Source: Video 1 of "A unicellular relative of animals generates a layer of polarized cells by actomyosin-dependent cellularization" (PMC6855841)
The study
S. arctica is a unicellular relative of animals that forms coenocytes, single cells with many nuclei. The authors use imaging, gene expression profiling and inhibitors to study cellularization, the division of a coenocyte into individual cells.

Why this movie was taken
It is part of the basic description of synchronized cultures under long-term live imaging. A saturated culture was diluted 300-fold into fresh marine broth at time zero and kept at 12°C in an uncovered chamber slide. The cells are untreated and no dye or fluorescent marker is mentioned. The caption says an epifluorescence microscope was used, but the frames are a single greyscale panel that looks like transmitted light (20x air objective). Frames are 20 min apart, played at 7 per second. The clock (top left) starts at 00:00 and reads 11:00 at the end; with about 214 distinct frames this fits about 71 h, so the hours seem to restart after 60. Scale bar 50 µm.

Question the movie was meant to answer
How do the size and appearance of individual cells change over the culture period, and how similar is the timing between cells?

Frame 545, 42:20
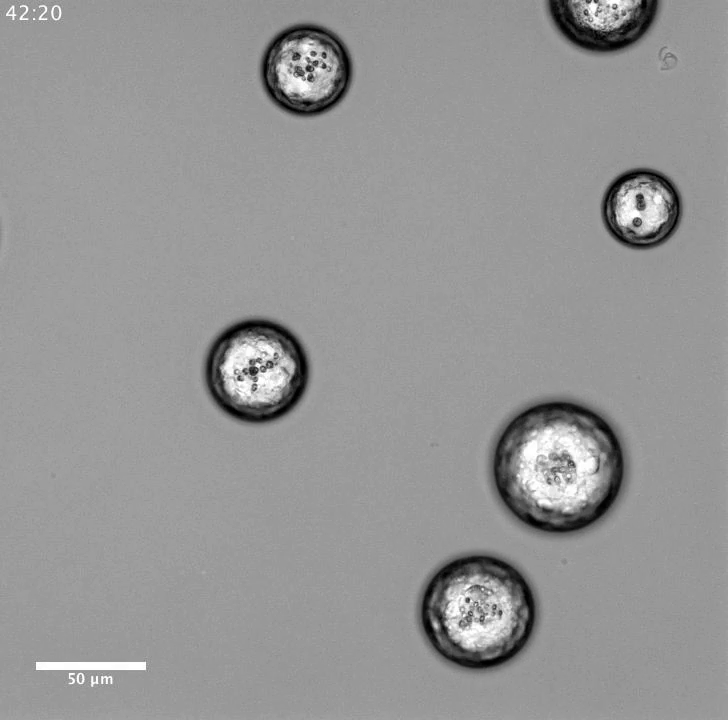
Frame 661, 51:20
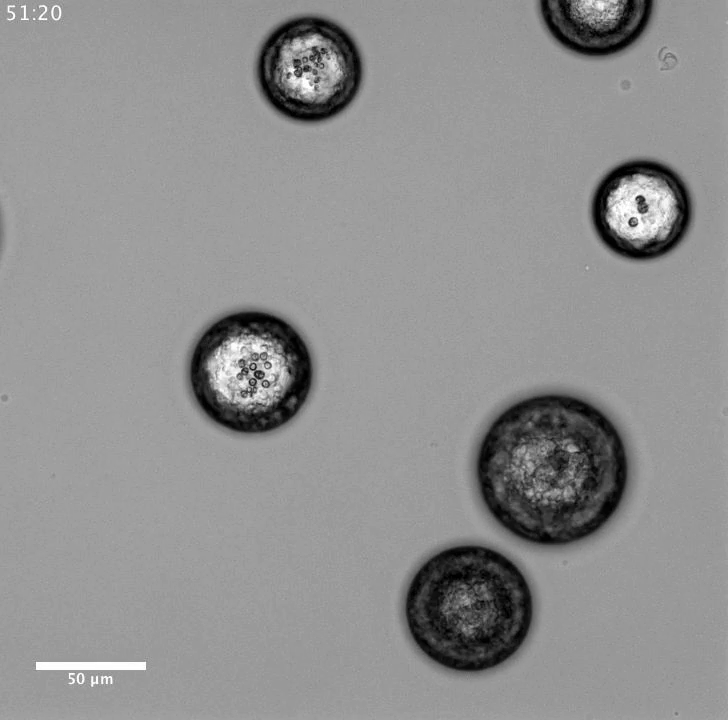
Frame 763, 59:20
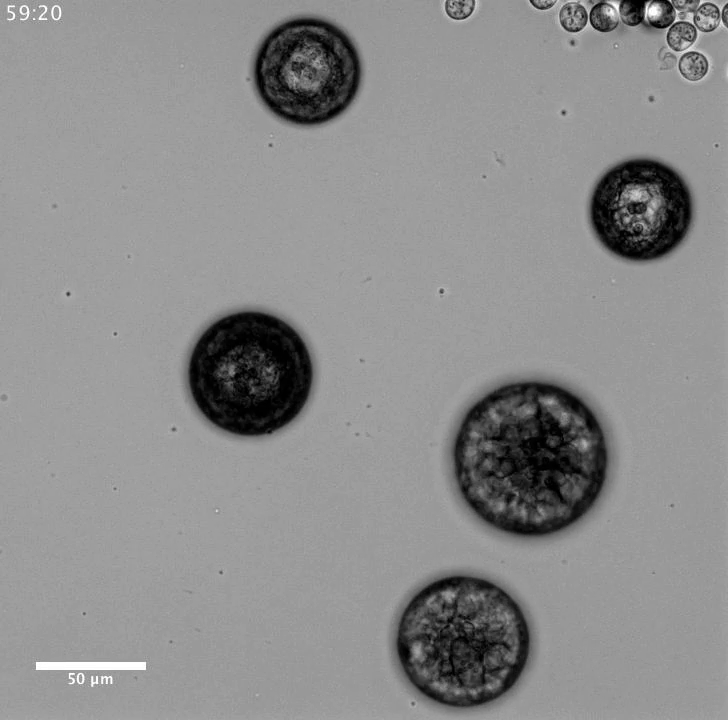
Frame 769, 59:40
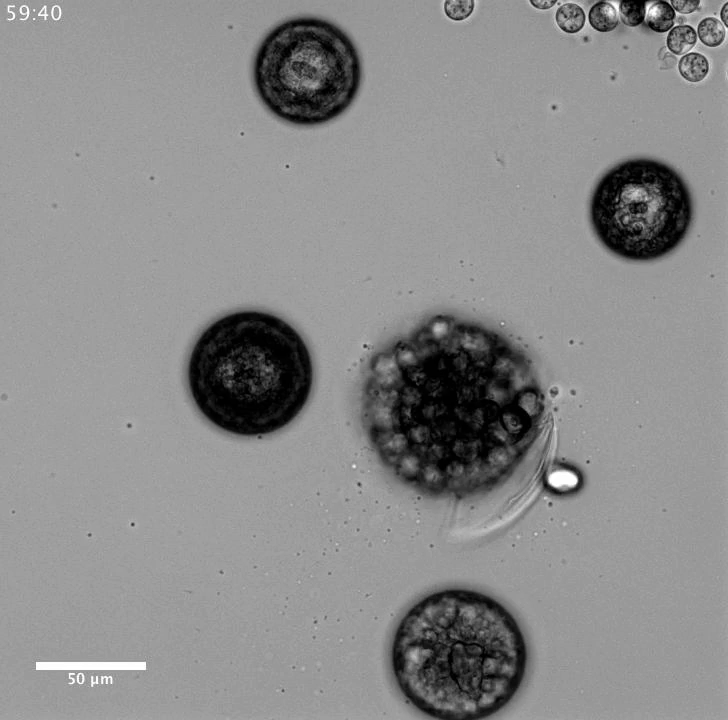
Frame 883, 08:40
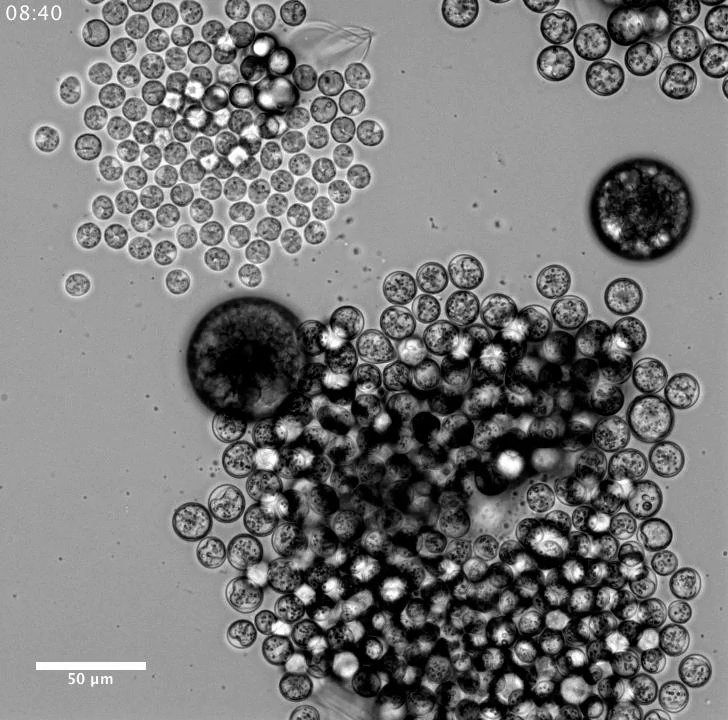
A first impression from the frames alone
Whole coenocytes shift by about 6 to 14 µm around the flip, before any wall opens. The partly visible cell moves about 12 µm sideways between 51:20 and 52:20, spanning its flip. The lowest cell moves about 14 µm and the largest about 6 µm between 56:40 and 58:40, spanning theirs, after staying within about 1 to 3 µm over the preceding hours. The top, smallest and mid-field cells hardly move then, so stage drift is unlikely. The earlier notes recorded only the later 6-7 µm push on the lowest cell when the largest burst. The top cell shifts about 4 µm around its own flip; the mid-field and smallest do not visibly move at theirs. The flip may deliver a mechanical kick, shift the centre of mass so the sphere rolls, or loosen the wall from the substrate. If so, outer position could serve as a label-free flip sensor.

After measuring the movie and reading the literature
Some settled giant cells shift while dividing inside
In one film, four of six many-nucleus cells moved 4 to 14 micrometres across the dish as their insides suddenly split into daughter cells, about three hours before the wall opened, but none of seven such events in three other films of the same paper showed a clear shift.

Sphaeroforma coenocytes are spheres that rest on the dish while they grow. The flip is the paper's name for the moment when the inward-growing layer suddenly turns into separate daughters. The first reader claimed that whole coenocytes shift then, before the wall opens.

The missing test comes first: nothing here tests the cause, and the shift did not clearly repeat. Seven flips in three other movies gave none: Video 2, 0 of 4; Video 3, 0 of 1; Video 6 control, 0 of 2. Two Video 2 cells do step or drift 2-3 µm around or after flip, but those panels jitter by about as much. Five of the seven cells touch neighbours, so they are weak negatives; two look free.

In Video 1 the observation stands in 4 of 6 cells. I fitted circles to every cell in all 214 distinct frames. A cell normally moves 0.1-0.2 µm per frame. Starting in the same 20-min interval as its flip, the edge cell moved about 11 µm, the largest 6 µm, the lowest 14 µm and the top 4 µm. For three of them no pre-flip hour matches this (0 of 151, 166, 167); the top cell has one match in 185 and is borderline. Mid and smallest did not shift. Unrelated jumps up to 3.3 µm occur during growth. Distant cells and fixed debris stayed put, so stage drift is out, although the largest and lowest cells moved 1-2 µm during the edge cell's flip. Outlines stayed closed until about 2.7-3.5 h later.

The cause is inference. Movement over 40-80 min that then stops argues against a single kick. A displaced centre of mass with passive rolling fits three of four movers, which go towards the side that brightened, and one frame pair of the lowest cell, where the interior lagged behind the outline. Against it, the lowest cell has no consistent bright side, both non-movers were lopsided and stayed, and the other frame pairs do not show a readable lag. Loosened adhesion remains open.

The paper measures diameter and timing; one kymograph may show a small unremarked step. The nearest later papers describe the flip as internal change and daughter detachment, and three searches found no report of displacement. What is left is a real, inconsistent and probably passive accompaniment of the flip in one movie, not a flip sensor.

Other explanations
1. Loss of wall-to-dish adhesion, then drift in weak flow or tilt (about 25%). For: rest before, movement only then. Against: directions differ (edge right, largest left and up, lowest down, top right and up) and cells stop. Untested; may combine with the main account.
2. Active push by actomyosin or daughters (about 8%). For: about 1% radius dip at flip. Against: an internal force cannot translate a closed sphere without traction (physics). Untested with inhibitors.
3. Push or flow from a neighbour (about 7%). For: largest and lowest flip within one or two frames of each other, and both moved over 1 µm during the edge flip. Against: about 9 µm of projected gap (centre distance 76 µm, radius sum 66.5 µm, computed), and the top cell moved with no flipping neighbour in view.
4. Chance or optical shift of the outline (about 10%). Plausible for the top cell (1/185 windows); not for edge, largest, lowest (0 of 151-167). Optics cannot give 14 µm of a circular outline.
Stage drift is rejected by bystanders and fixed debris.

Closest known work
Nearest: PMC6855841 (opened), the same movie and flip; differs in reporting no displacement.
PMC13710129 (opened, passages): flip ends furrow ingression with rapid detachment of daughters from one another; no whole-coenocyte movement found in the passages read.
PMC8963540 (opened, passages): calls flip a "developmental movement", defined as an internal change; sedimentation rate peaks just before release, consistent with a heavy settled cell; no lateral shift found.
PMC6013282, PMC6855799 (not opened).
Left as new: only the displacement of intact coenocytes at flip, 4 of 6 cells in one movie.

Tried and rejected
A first tracking script returned nothing and was rewritten. Block flow and rotation: near zero in static pairs, so the measure works, but reorganizing interiors spoiled most flip pairs. Brightness side as a general predictor of direction failed in lowest, smallest and mid. Size does not separate movers from non-movers: top (25.5 µm radius) moved, smallest (25 µm) and mid (30 µm) did not. The first Video 2 tracker was noisy and was replaced, but the replacement failed in panel 2. Flip as a position sensor: rejected, 4 of 13 flips. Single mechanical kick: disfavoured by the 40-80 min duration.

